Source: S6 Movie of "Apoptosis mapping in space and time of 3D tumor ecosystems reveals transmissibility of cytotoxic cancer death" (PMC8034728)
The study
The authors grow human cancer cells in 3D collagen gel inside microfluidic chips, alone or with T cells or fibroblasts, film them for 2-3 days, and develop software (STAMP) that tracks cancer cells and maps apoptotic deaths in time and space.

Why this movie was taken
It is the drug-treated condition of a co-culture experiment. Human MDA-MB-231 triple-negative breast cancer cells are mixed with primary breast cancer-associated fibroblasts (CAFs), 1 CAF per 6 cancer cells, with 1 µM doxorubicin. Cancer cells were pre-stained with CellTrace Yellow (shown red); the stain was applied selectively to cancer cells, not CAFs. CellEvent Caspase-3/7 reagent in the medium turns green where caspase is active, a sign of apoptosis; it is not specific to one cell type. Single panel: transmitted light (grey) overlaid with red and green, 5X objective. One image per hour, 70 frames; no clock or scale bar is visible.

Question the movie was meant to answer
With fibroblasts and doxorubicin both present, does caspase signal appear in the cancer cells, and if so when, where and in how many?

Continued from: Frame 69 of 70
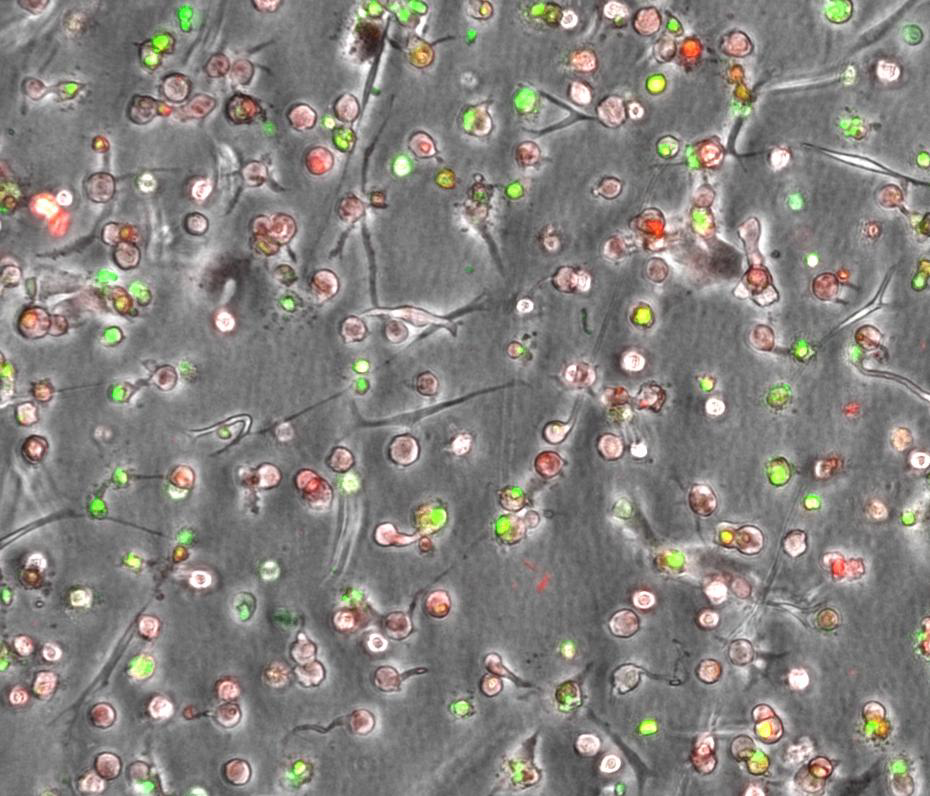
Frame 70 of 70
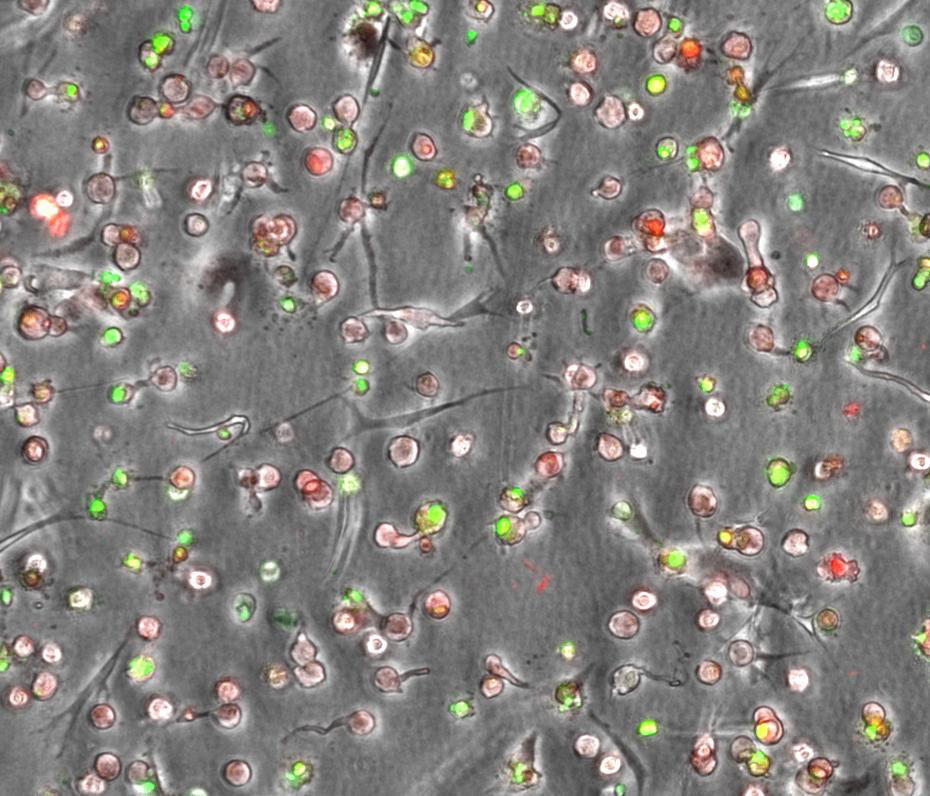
At the last time point, hour 69, a cancer cell passes from apoptosis towards what is probably secondary necrosis. Within one hour, a compact, strongly double-positive cell swells, gains a pale rim and loses much of its CellTrace while keeping caspase signal, as expected if its membrane fails and labelled protein leaks out. A second caspase-positive body also swells and turns diffuse; a CAF has shifted its branch point towards it and now curves around it, too late to have caused that death. Two CellTrace-positive cells become more ragged without clear caspase signal; this may be apoptosis ahead of the reporter, another death route, or a shape change that could still reverse.

Other CAFs withdraw or extend branches, so motility persists to the end. Caspase activity therefore does appear in cancer cells exposed to doxorubicin with CAFs present: sparse early, then accumulating asynchronously across the gel to about 90 caspase-positive bodies, equal to roughly a third of the starting cancer cells or slightly more. That is about twice the proportion in the companion drug-free co-culture at the same hour, so doxorubicin probably adds to a real background of death. Many cells remain round and caspase-negative, but surviving this window does not show that they escaped drug damage.

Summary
MDA-MB-231 cancer cells and CAFs share a collagen gel containing doxorubicin, which breaks DNA by trapping topoisomerase II. If damage signalling permeabilises mitochondria, executioner caspases cleave the reporter. At hour 0 nearly all cancer cells are round and intact, and the few caspase-positive bodies set a baseline. CAFs spread within three hours, then many migrate, branch and contact cancer cells until the end, while at least two become caspase-positive by about hour 20. By hour 12 scattered cancer cells have collapsed, some becoming caspase-positive hours later. Caspase-positive bodies then accumulate without a collective wave: about 15 at hour 20, 39 at hour 35, 58 at hour 44, 82 at hour 59 and 91 at hour 69, against about 240 cancer cells countable at the start. Neighbours often survive. This staggering fits damage crossing a death threshold at different times, perhaps broadened by mutant p53, although the movie does not measure damage. Dead cells fragment, lose CellTrace or swell, probably by secondary necrosis. Many cancer cells still look intact, and from about hour 44 more of them carry thin tails.

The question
Yes, caspase signal appears in cancer cells. Frame 1 shows the sparse baseline; frames 13 and 21 show the first convincing conversions; frames 36, 60 and 70 show accumulation. Positive cells are scattered through the gel, singly and in clusters, near CAFs and away from them. By the end caspase-positive bodies equal roughly 38% of the starting cancer cells; overlapping cells, fragments, a few CAFs and lost signals make this approximate, so about a third is a fair reading. Counted the same way, companion movies end at about 20% (CAFs, no drug), 22% (cancer cells alone) and 50% (doxorubicin without CAFs). Doxorubicin therefore probably about doubles death, with most of the excess after hour 35, and modest CAF protection is possible. With one field per condition and display scaling unknown, neither effect is proven. CellTrace also fades by about a quarter in caspase-negative cells, so its loss alone does not mark death.

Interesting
1. Collapse often precedes caspase signal by hours, some cells turn positive while nearly full-sized, and some blebbing reverses: two cells blebbed or lobed at hour 59 are round again by hour 61 without clear signal to the end, whereas one that blebbed at hour 55 and re-rounded turns positive by hour 63. This could reflect different apoptotic speeds, more than one death route, or failed divisions under DNA damage. The variation is clear; its cause is uncertain. Faster imaging with a chromatin label, a mitochondrial-potential dye and a caspase inhibitor would test it.

2. Many CAFs keep migrating under doxorubicin, and several reach dying cancer cells only after collapse or caspase activation, yet some CAFs die early. Whether CAFs tolerate the drug better than cancer cells is unknown, and attraction to dying cells is speculative. Tracking labelled CAFs around dying and living cells, with and without drug, would test both ideas.

3. A few broad, flattened cells show weak CellTrace-channel signal (frames 21, 36 and 60). Most are probably cancer cells spread on a channel surface: one round CellTrace-positive cell turns into such a patch between hours 45 and 49, and similar cells appear in the movie of cancer cells alone without drug. CAFs that took up cancer debris remain possible for some. Confidence is moderate. Separately labelled CAFs and confocal imaging would distinguish these.

